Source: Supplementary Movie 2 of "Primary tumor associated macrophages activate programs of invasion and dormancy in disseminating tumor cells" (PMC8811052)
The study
The authors implant a glass window over the lung of living, anaesthetised mice and use multiphoton microscopy to follow single GFP-labelled breast tumor cells in the lung. Cells either spread from a mammary tumor or are injected into the tail vein.

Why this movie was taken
It is part of the basic description of the imaging method, and follows one disseminated tumor cell located inside a lung blood vessel. Green is the GFP tumor cell, red is 155 kDa TMR-dextran in the blood (vessels), cyan is macrophages. Both panels show the same field: left, red channel averaged over time to sharpen vessel boundaries; right, raw data. The paper's time-lapse sessions for cell tracking lasted at least 8 h, but the interval, duration and scale of this movie are not given. The tumor line (mouse E0771 or human MDA-MB-231) and the route of arrival are not stated for this movie.

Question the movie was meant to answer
What, if any, movement does a tumor cell inside a lung vessel make over the recording?

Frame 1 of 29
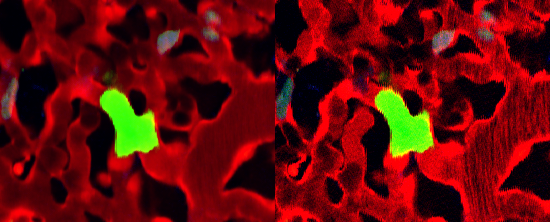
The alveolar capillary bed is holding a single tumor cell inside its lumen. This bed is a dense mesh of short, joined capillaries wrapped around air sacs. The 155 kDa dextran stays largely in plasma, so it outlines the perfused lumen, while the unlabelled gaps are mostly alveolar airspace and, probably, some tissue between vessels. Blood is flowing in the wide vessel beside the mesh: the raw data show fine dark streaks there, as expected when red cells, which exclude dextran, cross the field during the scan. Averaging blurs these streaks away and leaves a sharp wall.

The GFP-labelled cell has a broad, angular body with a blunt lobe extending into a neighbouring segment. It seems to fill the lumen and take on the shape of a branch point, with dextran-filled plasma against both ends. That fits a cell wedged where the vessels are too narrow for it, although adhesion to endothelium could also hold it, and one frame cannot separate the two. A faint GFP-positive spot lies just beyond the lobe, perhaps a part of the cell at another depth. Several macrophage-labelled cells lie along vessels and airspaces, none clearly touching it.

The movie tests whether this cell stays put, is pushed by flow, crawls along the vessel, or crosses the endothelium. For now it appears intact and intravascular; the lobe alone does not prove migration.

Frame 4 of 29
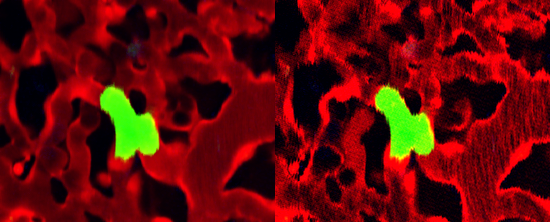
The tumor cell stays lodged at its branch point while its trailing or leading edge, we cannot yet say which, changes shape. The broad end, angular at first, rounds into a lobe beside the adjoining tissue gap, and the notch between its two corners deepens. The cell seems to straddle that gap, as if fitting into two branches. The blunt arm at the other end barely moves, so this is local reshaping without net displacement. Active cortical remodelling or passive moulding by blood pressure could each produce it.

The macrophage-labelled cells turn over much faster. Those in the first frame are replaced by others in the next, including a bright one near the tumor cell, and few remain by now. They probably travel through capillaries or cross the focal plane. Nearby segments also darken briefly in the raw data, consistent with passing blood cells displacing plasma. Perfusion apparently continues around the lodged cell.

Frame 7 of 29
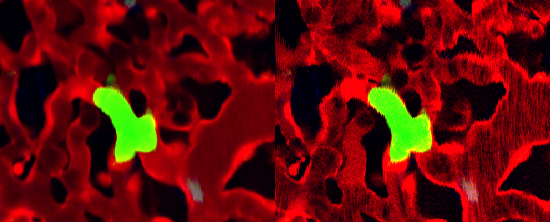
The tumor cell is now lengthening at its narrow arm, so the main activity has shifted from the broad end. Over frames 6 and 7 the arm's tip bends and advances into the adjoining capillary branch, closing on the plasma there. At the rear, the lobe beside the large airspace reaches slightly further down its own branch, while the other rear lobe holds. The cell is therefore stretching at both ends rather than relocating. The gradual advance, with the rear held, suits an actin-driven protrusion guided by the vessel wall, and makes the arm the likelier front. Pressure could also squeeze a soft cell forward, and flow direction in this branch is unknown.

The faint GFP-positive spot seen beside the arm in frame 1 is back at nearly the same site in frame 7, with a dim link to the arm. A small bleb or a process at another depth is more likely than a shed fragment, though light from another depth could mimic the link. The brief fringe along the cell's edge one frame earlier is tissue motion, not filopodia.

A macrophage-labelled cell newly appears at the edge of the wide vessel, well away from the tumor cell, giving no sign of an encounter.

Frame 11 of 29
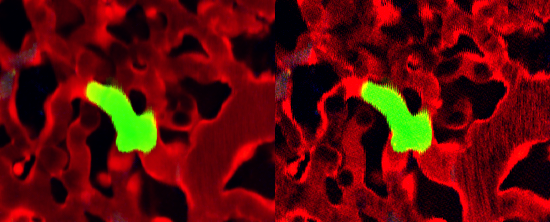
The tumor cell now pairs withdrawal at the broad end with advance at its arm, the first sign of net displacement rather than stretching alone. The rear moves first: the lobe lying in the branch beside the large airspace loses about half its visible area between frames 7 and 8, rounds up, and plasma refills the vacated lumen. The arm's tip makes its largest step along its branch one frame later, then creeps on to frame 11; the other rear lobe hardly moves.

Rear contraction driving the contents forward into the front suits actomyosin-driven crawling, though a pressure difference could push a soft cell the same way, and tissue motion in frame 8 makes the order less certain. Dextran ahead of the tip stays bright and uniform, perhaps slow plasma with few red cells in a plugged branch. In the capillary that opens beside the tip, a round dextran-excluding cell, probably a leukocyte, settles at the bend by frame 8 and stays.

The faint GFP spot fades but stays in place as the tip passes, arguing against a free fragment. Tiny dextran-like puncta in the rear lobe could be endocytosed or folded-in plasma. Macrophages still come and go without visible contact.

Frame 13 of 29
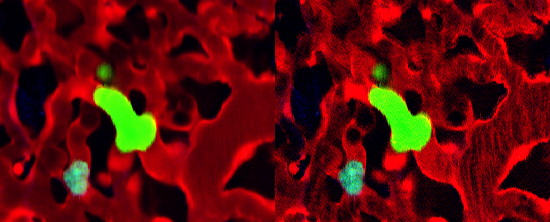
The tumor cell has stopped advancing and gives back some ground: its arm tip shortens, mostly by frame 13, and bright plasma follows it into the vacated lumen. The rear hardly moves but rounds up as its corners soften and its notch shallows. This reversal means the arm is a probing end, not yet a committed front, and it weakens steady pushing by blood toward the tip. Fluctuating cortical contraction or local pressure could both explain it.

As the tip draws back, a dim, round GFP-positive body appears just beyond it in frame 13, apparently joined by a faint neck. A bleb or a new process entering a branch at another depth is likely; a separate fragment is not excluded.

A macrophage-labelled cell is held in a capillary across the airspace in both new frames, unlike the earlier transient ones. Round dextran-excluding cells, probably leukocytes, also persist in that capillary, suggesting a local stall. The macrophage-labelled cell does not touch the tumor cell.

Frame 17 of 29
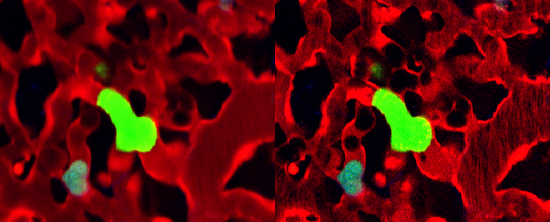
The tumor cell seems to be probing a second capillary branch while its main body stays lodged. The GFP-positive body beyond the arm tip brightens and fills out in frames 14 and 15 while its center moves further from the arm, then shrinks, dims and comes part of the way back by frame 17. A dim tail slants from it to the arm, and faint GFP signal joins the two through frame 16. This out-and-back movement with a link favours a process or bleb of the same cell, lying partly out of plane, over a drifting fragment, though light from another depth could imitate the link. The surrounding vessels keep their pattern through frame 16, so the swelling and first shrinkage are not explained by focus. By frame 17 the vessel outlines begin to change across much of the mesh, as if the imaged plane has shifted, so the last dimming could be partly optical.

The arm meanwhile gives back only a little more ground, and bright plasma remains ahead of it. Round dextran-excluding cells, probably leukocytes, now crowd the capillaries beside the arm, hinting at slowed local flow. The macrophage-labelled cell across the airspace stays put, changing outline slightly without touching the tumor cell, while others appear only for single frames.

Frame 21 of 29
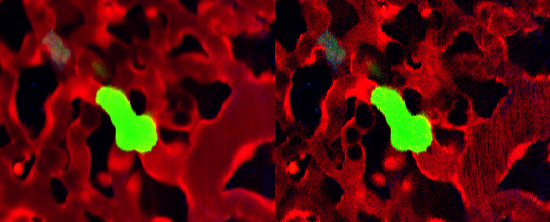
The tumor cell now holds its place: the arm, waist and rear lobes keep almost the same outline against the vessel walls, with tip shifts no larger than frame-to-frame variation. The earlier advance has therefore become a pause. Bright plasma still caps the arm, and dextran-like puncta in the rear lobe shift position, fitting mobile endocytic vesicles, though plasma folds remain possible.

The tissue around it looks different by frame 18: airspaces widen, walls sharpen and the plasma pocket behind the rear lobe fades, all lastingly. A shift of the imaged plane, perhaps as the lung settles, is more likely than remodelling of so many vessels at once.

The GFP body beyond the tip nearly vanishes in frame 19, returns elongated at the same site in frame 20, then dims. The vessel pattern hardly changes from frame 18 to 19, so this flicker fits repeated extension or blebbing, or an out-of-plane body moving in depth.

The macrophage-labelled cell held across the airspace is gone by frame 18, but it may have left the plane rather than the capillary. Two round dextran-excluding cells remain in that capillary and a third joins by frame 20, so the stall does not depend on that cell being in view. Other macrophage-labelled cells appear briefly: a thin streak in the wide vessel, probably carried by flow, and in frame 20 a faint one over the plasma ahead of the arm tip, without overlapping the tumor cell.

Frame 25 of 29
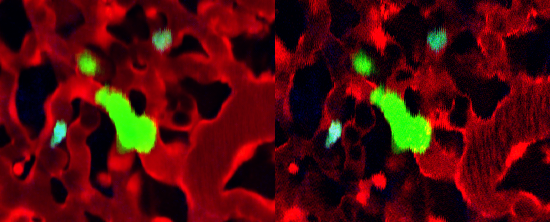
The tumor cell's main body remains lodged while the GFP-positive body beyond its arm becomes prominent again and the arm's own tip narrows. The body brightens in frame 22, becomes a compact sphere by frame 23 and persists through frame 25. Its bright center shifts slightly farther along the branch, leaving a dim tail behind. The surrounding vessels keep the same pattern across these frames, so a focus change is unlikely. Regrowth at nearly the same site favours repeated extension or blebbing from an out-of-plane process. However, the faint GFP trail toward the arm in frame 22 is lost by frames 24 and 25, so the body may be parting from the cell or linked to it only at another depth.

By frame 25 the arm ends in a small, dimmer knob behind a slight waist, perhaps a tip squeezed by cortical contraction; tissue motion blurs frames 24 and 25, so this is provisional. Bright dextran-like puncta cover more of the rear lobe than in the preceding frames, fitting continued plasma uptake, though folds are not excluded.

The three round dextran-excluding cells jostle but make no headway: the lower two move up together in frame 22 and are back by frame 23. That fits a stalled column rocked by pressure or breathing rather than steady slow flow. A bright macrophage-labelled cell appears near them in frame 25, without touching the tumor cell.

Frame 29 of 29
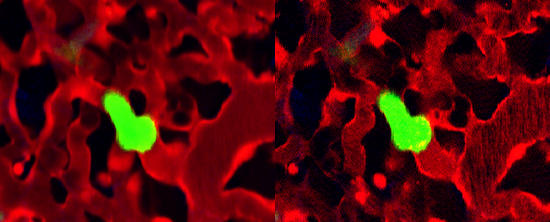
The tumor cell ends the movie by drawing its arm back while its rear stays lodged. The arm's tip is first pinched into a small knob behind a dimmer waist, clearest in frame 26 and still marked in frame 27. The thin end persists in frame 28, and the arm is shorter and bluntly rounded in frame 29, with neighbouring vessel walls in place. Cortical contraction probably pulls the tip in, though local pressure could push it back. Over the movie the cell shows small, reversible crawling-like movement inside the lumen, with no visible exit from the vessel.

The dextran-excluding cells leave the capillary beside the arm: the far end refills with plasma by frame 28 and the whole segment by frame 29. The capillary now opens onto the space the tip has just vacated, and the bright plasma that had capped the arm is replaced there by plasma of ordinary brightness, as if fresh blood were mixing in. This looks like an unplugged branch, but one frame cannot show that the arm was the plug.

The GFP-positive body dims sharply by frame 26 and lingers farther from the arm with no visible link, which weakens the attached-bleb reading and favours a separate or detached body, though a link out of plane is possible. A small macrophage-labelled spot lies near its former site in frame 28, and a faint macrophage-labelled streak overlaps it in frame 29; contact or uptake is unproven.

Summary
The lung's alveolar capillaries form a narrow, branching mesh in which a large tumor cell can lodge while blood keeps flowing nearby. Only frame numbers are available, so real speeds are unknown. At frame 1 the GFP tumor cell straddles a branch point, its broad rear against the vessel walls and a blunt arm in a neighbouring segment. The rear reshapes by frame 4. The cell stretches at both ends by frame 7; one rear lobe then withdraws between frames 7 and 8, plasma refills its space, and the arm extends to its furthest point at frame 11, mostly by frame 9. The arm gives ground by frame 13, pauses from about frame 17 to 23, narrows to a small knob around frames 25 to 27, and is shorter and rounded at frame 29, with its tip slightly behind its starting position. The cell therefore ends more compact, with little net displacement. Fluctuating actomyosin contraction probably drives this, though blood pressure could contribute. The imaged plane seems to shift between frames 16 and 18, so outlines before and after it compare only roughly. Macrophage-labelled cells mostly come and go within a few frames; one stays across the airspace from frame 12 to 17. Plasma streaking in the wide vessel shows flow throughout.

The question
The tumor cell stays lodged but active: it extends, withdraws and rounds up inside the capillary without travelling away. Frames 5 to 7 show it stretching, frames 7 to 8 the rear lobe withdrawing, frames 8 to 11 further arm extension, frames 11 to 17 the arm giving ground, frames 17 to 23 a near pause, and frame 29 the shortened arm. It does not visibly leave the vessel. The movie answers clearly that local, reversible movement occurs with little net travel. It answers only partly what that movement is: without flow direction, an actin reporter or an endothelial marker, active crawling and passive moulding cannot be fully separated. A single plane could also miss processes crossing the wall, and one cell cannot show what is typical.

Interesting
1. A GFP-positive body lies beside the arm, faint in frame 1. It swells and moves outward in frames 13 to 15, subsides, and returns in frames 22 to 25. Faint GFP joins it to the arm through frame 16 but not from frame 24, and by frame 26 it lies farther off before overlapping a macrophage-labelled streak in frame 29. It may be a process in a second branch that later detaches, or one whose link lies out of plane. Nonclassical monocytes are reported to engulf tumor material in the lung (PMC10325638). Confidence is moderate for an early link, low for shedding or uptake; z-stacks and a membrane-labelled tumor line would test it.

2. Round dextran-excluding cells, probably leukocytes, collect in the capillary opening beside the arm: one by frame 8, two by frame 12, three by frame 20. They jostle without advancing and clear by frame 29. The stall begins as the arm extends and ends as it retracts, so the tumor cell may plug that branch. Yet alveolar capillaries are the main site where leukocytes are ordinarily retained in the lung (PMC7145899). Confidence is moderate for the stall, low for the cause. Leukocyte labels, flow tracking and tumor-free capillaries would test it.

3. Bright dextran-like puncta are more extensive in the rear lobe in frames 23 to 29 than in frames 13 to 22, suggesting plasma uptake, perhaps macropinocytosis. Confidence is low, since folds or overlying plasma could mimic them and part of the rise follows the plane shift. Lysosomal labelling, z-stacks and the inhibitor EIPA would test it.

